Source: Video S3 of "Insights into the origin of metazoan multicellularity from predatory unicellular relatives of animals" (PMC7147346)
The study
The authors isolated three newly found single-celled holozoans, protists related to animals, from freshwater sites in Vietnam and Chile. They kept them in clonal culture and described their cell forms, behaviour and ultrastructure by light and electron microscopy.

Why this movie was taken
It is part of the basic light-microscopy description of one species, Syssomonas multiformis (clone Colp-12, from a freshwater pool in Vietnam). Live, unlabelled cells were filmed with differential interference contrast (63x water immersion objective, analog video camera); observations were made at 22 °C. There is no fluorescent marker, so the blue-grey colour reports nothing specific. It is a single panel with black borders. The culture also contains the bodonid flagellate Parabodo caudatus, supplied as food, and bacteria (Pseudomonas fluorescens) on which the bodonid was grown. The caption says Parabodo cells are also visible. No clock or scale bar is visible in the frames supplied, and the frame interval and playback speed are not stated.

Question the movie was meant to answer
What do the shape, surface and flagellum of a living Syssomonas cell look like, and how does it move and change over time, if at all?

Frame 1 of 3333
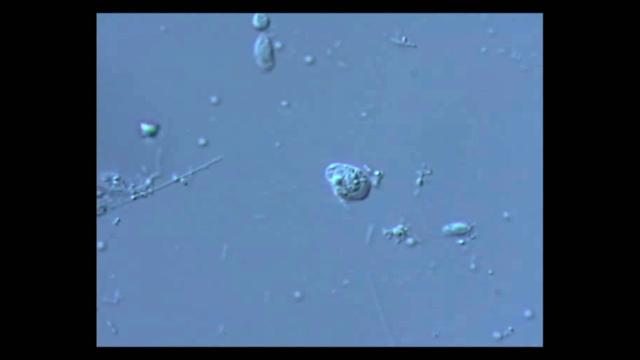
The granular cell at the centre is most likely *Syssomonas multiformis*, a holozoan predator that eats other eukaryotic flagellates. Related work describes its swimming form as a rounded cell driven by a single flagellum that beats behind it, and opisthokonts in general share this arrangement. Its surface has no rigid wall, so actin beneath the membrane can in principle reshape the cell, and the movie can test how far shape and flagellum change in one living individual. The food chain is in the same drop: bacteria feed *Parabodo*, and *Parabodo* feeds *Syssomonas*. The smaller, smooth oval cells are probably *Parabodo*, though their flagella are not resolved.

At this moment the cell is not a smooth sphere. It narrows to a clear, rounded lobe at one end, while refractile granules and vacuole-like bodies, probably food vacuoles or reserves, crowd the middle and a smoother, clear zone borders the opposite side. The lobe could be cytoplasm pushed out by the cortex or a large vacuole bulging the surface. The refractile beads touching one flank look like the bacterial clumps lying elsewhere on the glass, so they are probably bacteria and not a pseudopodium. A very faint line beyond the lobe could be a flagellum. A single frame cannot show whether the cell is moving or attached.

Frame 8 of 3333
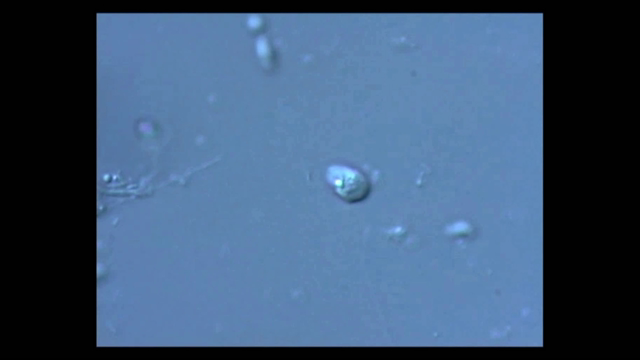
The *Syssomonas* cell stays in place and keeps its orientation over these few frames, so it is not swimming; it may be resting on the glass or attached to it. The broad end and narrower lobe keep nearly the same outline, so there is no evidence of active reshaping yet. The smoother look of the cell comes from refocusing, since the neighbouring bacteria and probable *Parabodo* blur at the same moment.

The new plane shows that the predator is a thick body, with relief still sharp where its flatter neighbours have blurred. One highly refractile body remains at the base of the lobe, probably a reserve granule or food remnant. The beads at the flank fade to a smudge together with the other bacteria, as expected if they lie on the glass. A short curved line now lies just beyond the lobe; it could be part of a flagellum crossing this plane, or a bacterium, as no connection to the cell is visible.

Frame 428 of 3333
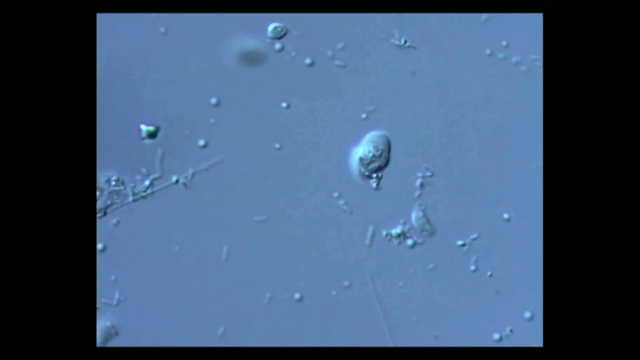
The *Syssomonas* cell slides about 13 µm, roughly two-thirds of its length, over a cluster of bacteria while it rolls and changes outline, and its flagellum is now clearly joined to it. A scale bar shown early on gives a body of nearly 20 µm. The flagellum, about 50 µm long, leaves the side facing away from the slow travel. It runs bowed, then nearly straight, and swings downward until its base shows at the cell's underside, with the free part hooked. So slow a swing suggests trailing or steering more than propulsion, though a faster beat could be missed. In places the flagellum is sharp together with bacteria, so part of it lies close to the glass. The straight filament below the cell never moves and is something else.

The outline goes from compact to irregularly lobed, then to a smooth elongated body with a slight waist, and now bears a clear rounded lobe above a granule-packed base. Rolling explains part of this, but the passing lobed and waisted outlines suggest the wall-less cortex also deforms, probably through actomyosin.

The refractile cluster stays fixed to the glass: it starts at one flank, is covered and reappears at the opposite pole because the cell moves past it. It is therefore separate bacterial material. Probable *Parabodo* move nearby, and none is captured.

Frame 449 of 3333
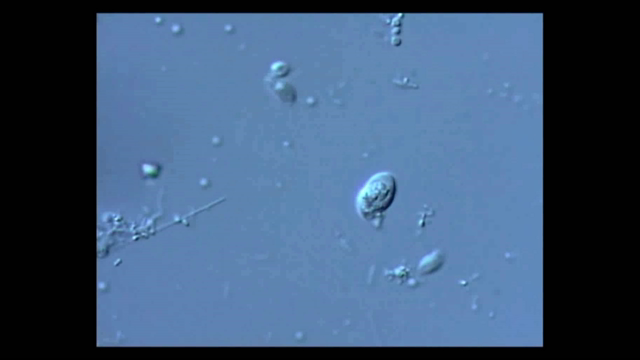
The *Syssomonas* cell holds its position and orientation: it and the bacterial clumps shift together, so the stage moved and the predator did not swim. With focus raised into the cell, its blurred flank resolves into a smooth margin continuous with the clear lobe. The lobe and "granule-packed base" of the last note are therefore parts of one ovoid body with a shallow notch, and much of that apparent shape change was optical. Clear cytoplasm borders a central mass of granules and vacuoles, probably food vacuoles and reserves.

The refractile cluster at the lower pole softens as the other bacteria on the glass do and keeps its place among them, so the cell merely touches or overlies it. No flagellum is resolved.

The probable *Parabodo* beside the bacterial clump pivots through more than a right angle but stays close, perhaps browsing or anchored by a flagellum. The predator does not visibly respond.

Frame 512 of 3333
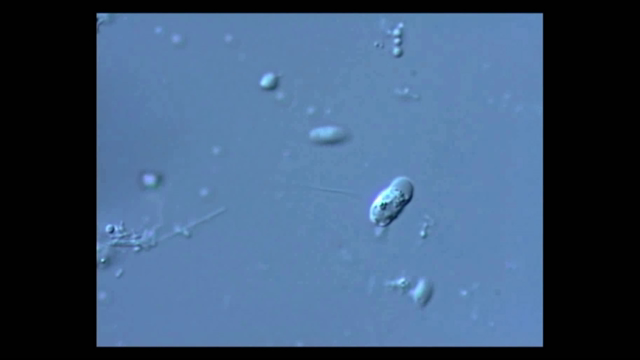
The *Syssomonas* cell lengthens and gains a distinct clear lobe while shifting only about 5 µm. Its clear cap grows step by step until a notch sets it off from the granule-packed body. The lobe is sharp in its own plane, so the last note put too much of this shape down to focus. Probably the wall-less cortex is contracting and pushing granule-free cytoplasm outward. A bulging vacuole, or rolling that brings the lobe into profile, could look similar.

The body slides on past the refractile cluster, which keeps its place on the glass and sharpens with the bacteria there when the focus drops. The cell's lower pole still overlaps it, but since the cell keeps moving relative to it, nothing shows that the cluster holds the cell.

A fine line now points at the cell's flank, on the side away from its travel. It is probably the flagellum seen earlier, though here it fades before reaching the cell.

One smooth oval cell leaves its rounder neighbour, turns and briefly shows a thin flagellum at one end, supporting its identification as *Parabodo*. It passes uncaptured.

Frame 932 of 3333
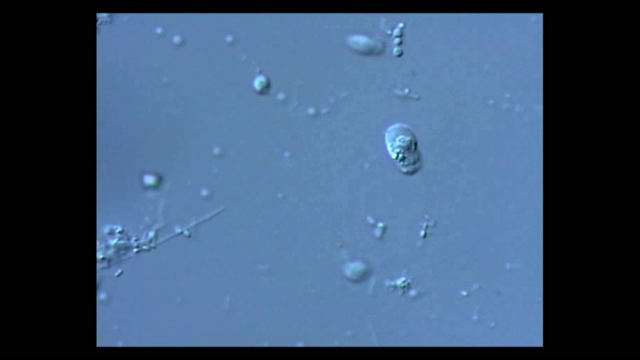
The *Syssomonas* cell now appears to crawl like an amoeba, creeping clear of the bacterial cluster it was overlapping. The nearby bacteria stay put, so neither stage movement nor bulk flow explains the shift. While still beside the cluster, it forms a deep waist and the granules gather in its broader half. It then swings round and advances about 20 µm in all, roughly one body length, clear rounded cap leading and narrow granular lobe behind. That rear lobe shortens until it nearly merges with the body.

Probably actomyosin contraction at the waist and rear drives cytoplasm into the soft front. The granules' shift toward the cap makes a simple bulging vacuole less likely. A long, faint line, probably the flagellum, shows now and then: it first points away from the flank, then comes to lie to the side and behind as the body swings round. That favours trailing over pulling, though its base is not resolved and contact with the glass is not shown.

The cluster, now fully uncovered, has kept its shape and place on the glass throughout. The cell therefore neither carried it nor visibly dragged on it. Probable *Parabodo* roam nearby, and none is seen captured.

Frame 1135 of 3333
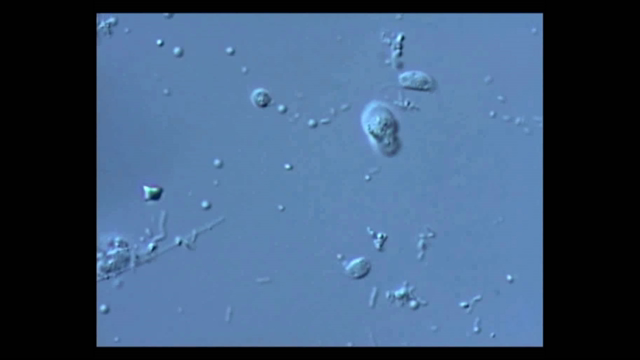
The *Syssomonas* cell keeps changing shape and advances unevenly, covering about 15 µm, somewhat less than one body length, relative to the bacteria. Its clear cap first broadens into two shallow bulges with little forward progress. The cap then rounds up again and the cell moves off in steps, cap leading and waisted granular lobe behind. Local yielding of the actin cortex probably lets cytoplasm swell the front, though rolling may contribute to the outlines.

Late in the interval, a long curved filament runs back from beside the rear lobe for at least two cell lengths. It is most likely the flagellum, trailing as expected for an opisthokont, so any thrust would push the cell and not pull it. When the bacteria on the glass come into focus, the predator's margin blurs, so much of its body stands above them; amoeboid crawling is now less certain.

A probable *Parabodo* passes beside the cap, apparently at another depth, and leaves toward a bacterial clump uncaptured.

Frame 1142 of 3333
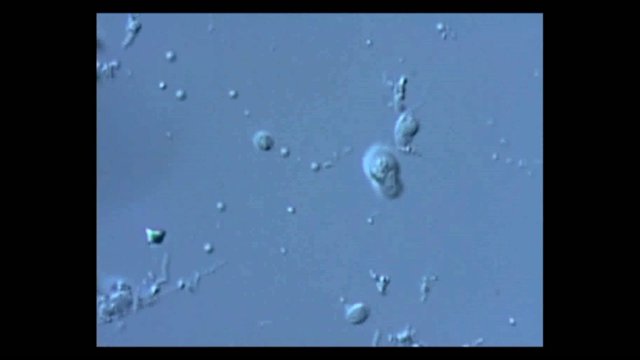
The *Syssomonas* cell pauses: it and the surrounding bacteria shift together as the stage moves, leaving almost no travel of its own. Its broad clear cap and narrower granular lobe persist, so this polarised shape does not depend on rapid locomotion. A slightly different focal plane shows the rear lobe as a pale tongue running up into the granular mass, bordered by a crease. The lobe may partly overlap the main body, or the crease may mark a vacuole boundary; neither can be called new. No flagellum is resolved, so the trailing filament gains no further support.

The active cell is the probable *Parabodo* nearby. It pivots through roughly a right angle until one end overlies a small bacterial clump, consistent with browsing on bacteria, though ingestion is not shown. A faint line near its opposite end may be a flagellum. The two cells come close without visible capture or any predator response.

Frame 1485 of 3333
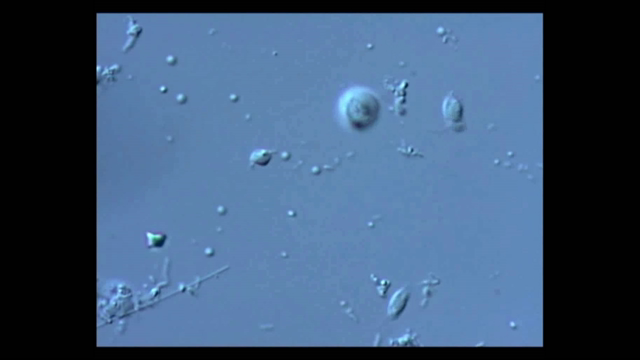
The *Syssomonas* cell creeps about one body length, then darts: after some 19 µm of slow travel over most of the interval, it covers roughly 11 µm in the last dozen or so frames, more than ten times faster. The bacteria and the smaller rounded cell stay put, so neither the stage nor a general current carries it. Such a sudden change suits flagellar thrust, perhaps after release from the glass, better than crawling, but the flagellum is out of focus during the dart and no beat is seen.

Before it, the flagellum is plain: a fine, smooth filament more than two cell lengths long, arising from the flank near the waist and trailing away from the direction of travel. It is almost straight during the slow phase, then hooks near its base and swings as the body turns through a large angle. Flagellum and body are sharpest while the bacteria on the glass are blurred, so both lie above that surface here.

The waisted body shortens and broadens until it looks round as the dart begins. Cortical relaxation could merge cap and lobe, but an end-on view would look similar, and the final outline is defocused. The sharp edge of the clear cap also keeps a large vacuole possible.

A probable *Parabodo* stays against the predator's cap and flank for about a hundred frames, perhaps at another depth, and swims off uncaptured just before the dart.

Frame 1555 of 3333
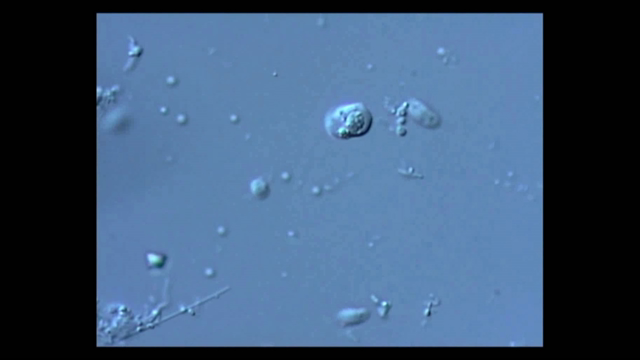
The *Syssomonas* cell ends its dart abruptly and rests as a compact ovoid. The last 5 µm or so of travel come in the first few frames, and after that it hardly moves past the bacteria, so whatever drove it switched off or the cell caught on the surface. In focus, it has no waist or separate rear lobe, so the shortening in the last note was not just blur, although the perfectly round outline partly was. Cap and lobe have probably merged as cortical tension evened out, but a turn of the body could still hide the waist.

Clear cytoplasm stays on one side, and the other holds a rounded granular body, probably a food vacuole, with a smaller refractile cluster at the margin. The cell thus remains polarised inside without its waist. Raising the focus sharpens the cell while the bacteria disappear, again placing much of it above the glass. No flagellum is resolved, so the stop cannot be tied to its beat.

A probable *Parabodo* swings round and brings one end up to the bacterial chain, perhaps browsing. It stays apart from the predator, which shows no clear pursuit.

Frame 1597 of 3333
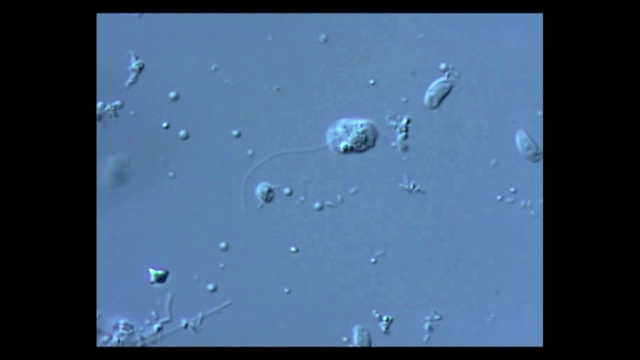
The *Syssomonas* cell stays almost fixed relative to the bacteria while its flagellum swings and bends. The flagellum first shows only in traces, then as a faint, nearly straight line, and finally as a smooth curve more than two cell lengths long, joined to the margin of the clear side. Dynein-driven sliding of its microtubules probably bends it, yet the body makes no clear progress, so this slow bending gives little net thrust or the cell is loosely held.

The flagellum is now sharp together with bacteria on the glass, so it lies near that surface, not always above it as my earlier notes implied. Surface contact could anchor the cell, but none is shown. Its attachment beside clear cytoplasm also means the clear side is not reliably the front. The body looks slightly longer and less regular, partly because focus is lower.

The probable *Parabodo* leaves the bacterial chain, turning until one end reaches another clump, consistent with grazing. The predator does not pursue it.

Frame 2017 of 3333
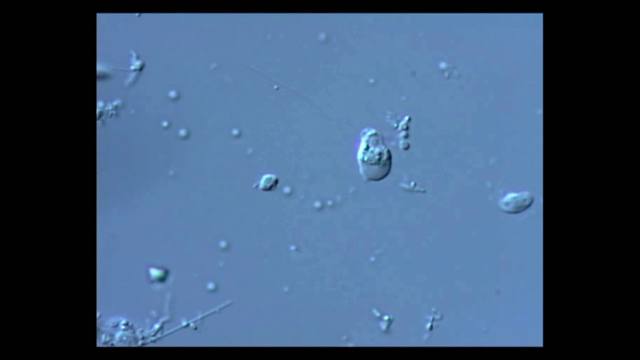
The *Syssomonas* cell creeps up to the bacterial chain, pushes it aside, then turns away and rebuilds its waisted, capped form. It advances about 13 µm as the curved flagellum straightens behind it, already waisted where its broad front meets the chain. As the front presses on, the chain's near end swings away by about 4 µm while its far end stays put; when the cell pivots clear, the chain returns to its old line. The neighbouring clump does not move, so this is local contact: the cell exerts real force, and the chain springs back from an anchored end. Whether a cortical push or flagellar thrust supplies that force is not shown.

The cell pivots through roughly a right angle and moves on past the chain, fastest at the end, when a faint straight line points back from its narrow lobe; this is probably the flagellum, though its base is unresolved.

The pale flagellar side becomes the narrow rear lobe, holding a rounded vacuole-like body. A smooth clear cap swells at the opposite, leading end late in the interval, leaving the granules between. The clear side in my last note was therefore probably this pale rear, not the leading cap. Actomyosin tightening at the waist could drive cytoplasm into a yielding front, but an expanding vacuole or rolling could also show the cap.

Probable *Parabodo* move between bacterial clumps, one briefly showing a fine flagellum-like line; none is captured.

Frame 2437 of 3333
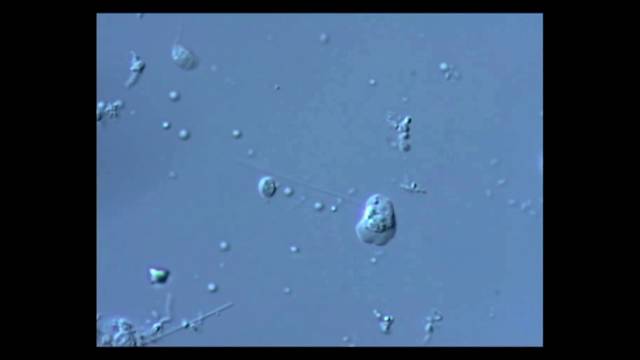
The *Syssomonas* cell creeps on in uneven steps, a little over one body length past the stationary bacteria, with its clear cap leading and the narrow end behind. Midway it shortens and looks rounder, partly because focus changes, then returns as a compact ovoid with only a shallow cap. Finally the cap spreads into a broad, clear front split by notches into two or three rounded lobes, free of granules.

Several lobes are hard to explain by a single swelling vacuole, so local actin-driven protrusion or yielding of the cortex is now more likely, though rolling may still add to the outline. The flagellum, more than two cell lengths long and nearly straight, runs obliquely backward from the flank near the narrow end. No beat is resolved, and the lobed front is sharp together with bacteria on the glass. I therefore discounted amoeboid crawling too strongly earlier, although adhesion and flagellar thrust remain untested.

Probable *Parabodo* swim or pivot nearby, one with a flagellum at its end, and none is captured.

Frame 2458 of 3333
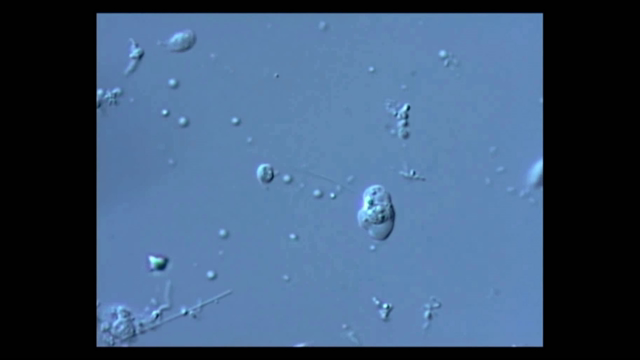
The *Syssomonas* cell remodels its clear front, replacing several broad lobes with one dominant rounded lobe. The notch between the lobes moves to the side as one bulge lengthens forward and its neighbour shrinks to a low shoulder. Granules stay behind a sharp boundary, so mainly clear cytoplasm fills the new front. Probably the actin cortex yields under the growing lobe while tension returns over the shrinking one, steering cytoplasm between them; a slight roll could add to this.

Relative to the bacteria, the front gains about a seventh of a body length and the narrow rear follows by less, so the body lengthens, narrows and regains a waist. Most of the apparent shift is stage movement. The flagellum keeps almost the same angle and place behind the cell, with only a faint bow. Reshaping therefore happens without a visible flagellar swing, favouring a cortical cause, though a fast beat could be missed.

A distant probable *Parabodo* swings back and forth nearly in place, as if loosely anchored. The smaller rounded cell near the flagellum stays put, and neither is approached.

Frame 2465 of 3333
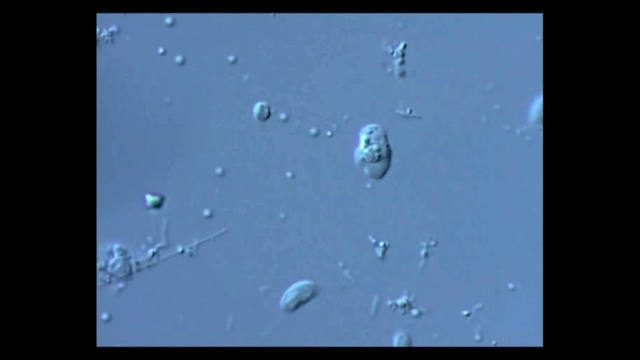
The *Syssomonas* cell holds its new shape and hardly travels: the bacteria, the smaller rounded cell and the predator all shift together as the stage moves, leaving the predator a forward gain of at most a few percent of its length. The single dominant clear lobe still bulges from the front, the low shoulder persists beside it, and the granules stay packed behind the same sharp boundary. The lobe therefore outlasts the reshaping seen in the last note. Probably the cortex has reached a brief balance between internal pressure and tension, though so short an interval cannot show how stable that is.

The flagellum fades to a faint, slightly bowed line at the same angle behind the cell, so it is still extended and has not swung.

A smooth, bean-shaped cell with a lengthwise crease, probably *Parabodo*, comes into view mainly through the stage shift. It lies more than two predator lengths away, so no encounter is under way.

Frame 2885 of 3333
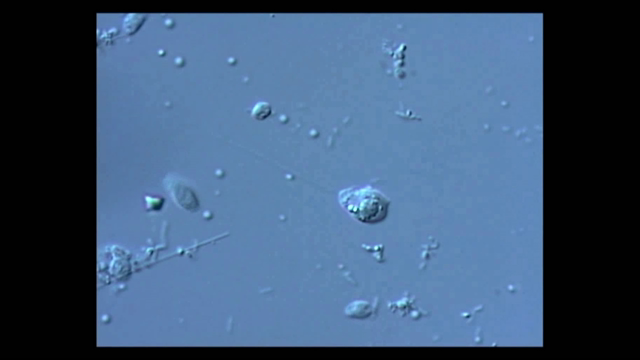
The *Syssomonas* cell loses its dominant clear lobe, creeps about 20 µm, one body length, past the stationary bacteria and turns its narrow end sideways. Granules fill most of the front, then a smaller cap briefly returns, so the lobe's balance was short-lived. Cortical tension probably returned over the lobe, though rolling may hide part of it.

On its way the cell covers a rod-and-dot pair of bacteria without displacing it, so it glides over or beside them here. The pair re-emerges at its flank as short fine lines that look like projections but keep their place on the glass as the cell moves. The cell itself makes brief pointed corners, one where the flank meets these bacteria and another near the leading side at the end; they travel with it and are probably small cortical points or folds. No lasting filopodia are shown. The flagellum still trails for over two cell lengths from near the narrow end, swinging briefly to a new angle and back. A rounded granular body, probably a food vacuole, becomes distinct.

One probable *Parabodo* meets a bacterial clump, which changes orientation, consistent with it being nudged during browsing. None is captured.

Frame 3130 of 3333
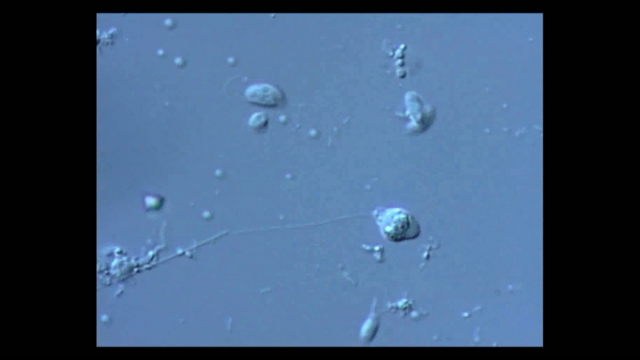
The *Syssomonas* cell creeps about three-quarters of a body length past stationary bacteria, its front veering toward two clumps at the end, while its flagellum sweeps slowly through roughly 35 degrees behind it. The flagellum, nearly three body lengths or about 50 µm long, joins the narrow, knobbly rear. Its end finally overlies the tip of the straight filament, perhaps in contact, though they may only cross in projection. So slow a sweep probably reflects trailing or dragging rather than a propulsive beat, but a faster beat could be missed.

The clear cap broadens into shallow lobes, becomes smooth and nearly round, then bulges again on the leading side, consistent with repeated cortical yielding and tightening plus some rolling.

The rod-and-dot pair beside the flank stays on the glass as the cell leaves, and the margin it touched is smooth.

One probable *Parabodo*, trailing a long flagellum, curls around the smaller rounded cell; others gather by bacteria. None is captured.

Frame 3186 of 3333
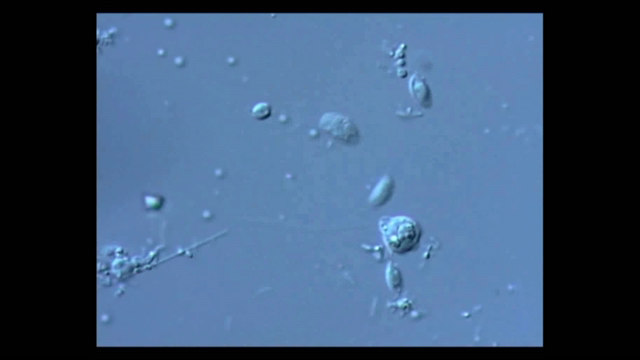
The *Syssomonas* cell rounds up and slows, creeping only about a quarter of a body length into the gap between two bacterial clumps. Its clear cap shrinks to a thin rim while the granules spread over most of the body, leaving the small rear knob. Even cortical tension could draw the cap back into the body, although rolling could hide part of it.

The flagellum stays joined near that knob. It is nearly straight, then bows smoothly and fades, its far part lying clear of the straight filament's tip. The apparent contact in my last note was therefore brief or only a crossing in projection, not a lasting anchor. No propulsive beat is resolved.

Two probable *Parabodo* separate at a bacterial clump; one comes within a body length of the predator. Another swims from below until its end nearly meets the predator's margin, with no visible capture or response. The large one leaves the smaller rounded cell, passing over bacteria, which suggests it swims above the glass.

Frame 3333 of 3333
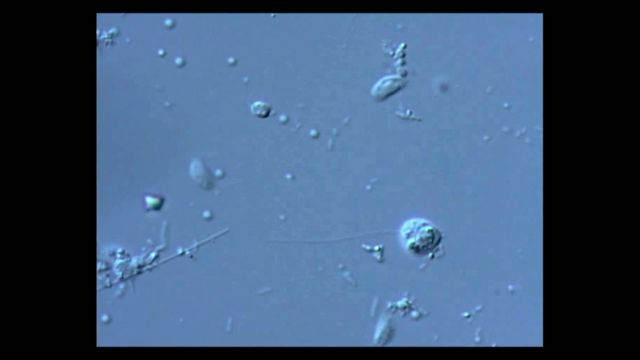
The *Syssomonas* cell loses its small rear knob and creeps just under half a body length past the stationary bacteria, until its leading edge overlaps a bacterial clump. It barely moves at first. The knob then disappears into a smooth oval as travel resumes, and the outline ends slightly rounder. Rising cortical tension could draw the knob in, though rolling could hide it. The flagellum still leaves the rear without the knob, so the knob is probably not a permanent flagellar base.

The flagellum, about three body lengths long, passes from nearly straight to bowed to a shallow S. Its far end moves away from the straight filament as the cell advances, which argues against a lasting anchor there. These slow curves suit trailing, but a faster beat could be missed.

One probable *Parabodo* passes across the flagellum without visibly bending it, probably at another depth, and swims off. The one near the predator's margin also leaves, and another returns to the bacterial chain. No capture is seen, so feeding remains undocumented here.

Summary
*Syssomonas* is a predatory, opisthokont protist without a rigid wall, so its cortex can reshape while a single flagellum trails. An early scale bar gives a body nearly 20 µm long and a flagellum of about 50 µm, joined to the cell from the first 250 frames on. The cell first rolled and slid over a bacterial cluster fixed to the glass, formed a clear lobe (frames 1–512) and crept clear of the cluster (by 932). It crept on, rounded up, then darted about 16 µm in roughly 20 frames (1471–1489), more than ten times faster than before, and stopped as a compact ovoid (1555). It pushed a bacterial chain aside by about 4 µm, and the chain sprang back as the cell turned away (about 1720–1970). A waisted, capped form returned by 2017. The clear front split into lobes at 2437, one dominated at 2458–2465, and the cell ended rounded, its flagellum still extended (3333).

Measured against stationary bacteria, its path looped: about 73 µm from the start at frame 1555, about 25 µm at the end. Cortical tension probably drives the reshaping; flagellar thrust, adhesion or both may move the cell. Probable *Parabodo* grazed nearby, and none was captured. Real times are unknown.

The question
The movie answers it partly. Form is clear: a flexible, granule-filled cell with a smooth clear border alternates between capped or waisted (932, 2465), multilobed (2437) and rounded (1555, 3333) outlines. These changes are reversible, although focus and rolling exaggerate some. It has one visible, long, smooth flagellum trailing from the rear or flank (97, 1285, 2437, 3130, 3333). No lasting surface projections were found; the fine lines at its flank around 2700–2890 are bacteria on the glass, and only brief pointed corners belong to the cell. The cell creeps, pauses, turns and once darts. It can push objects it meets (1831), but how it moves is unresolved: no propulsive beat or adhesion to the glass was shown. Speed in real units cannot be given without a frame interval.

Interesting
1. A granule-free front swells, splits and retracts while the flagellum barely changes angle (2437–2465). It could be bleb-like or actin-driven protrusion. Confined choanoflagellates also bleb and crawl with myosin, but most of them retract the flagellum (PMC7895527); here a deforming cell keeps a full-length one. I am fairly sure of the reshaping, less of the cause; a vacuole or rolling may contribute. Test with three-dimensional imaging, actin and vacuole dyes, and actin or myosin inhibitors.

2. The cell has two paces: a slow creep with a trailing, slowly sweeping flagellum (3130–3333) and one sudden dart (1471–1489). The dart may be flagellar swimming after release from the glass, and the creep may be crawling that drags the flagellum. Confidence is low to moderate, because the flagellum was out of focus during the dart and a fast beat could be missed. Test with high-speed video, interference reflection microscopy for adhesion, and flagellar inhibition or removal.

3. A probable *Parabodo* lies against the predator for about a hundred frames (1357–1465), and others pass within a body length (3186), without visible capture. The predator may be fed, may need direct contact, or the cells may lie at different depths. Confidence is low for any explanation. Test by comparing starved and fed cells with three-dimensional tracking of encounters.

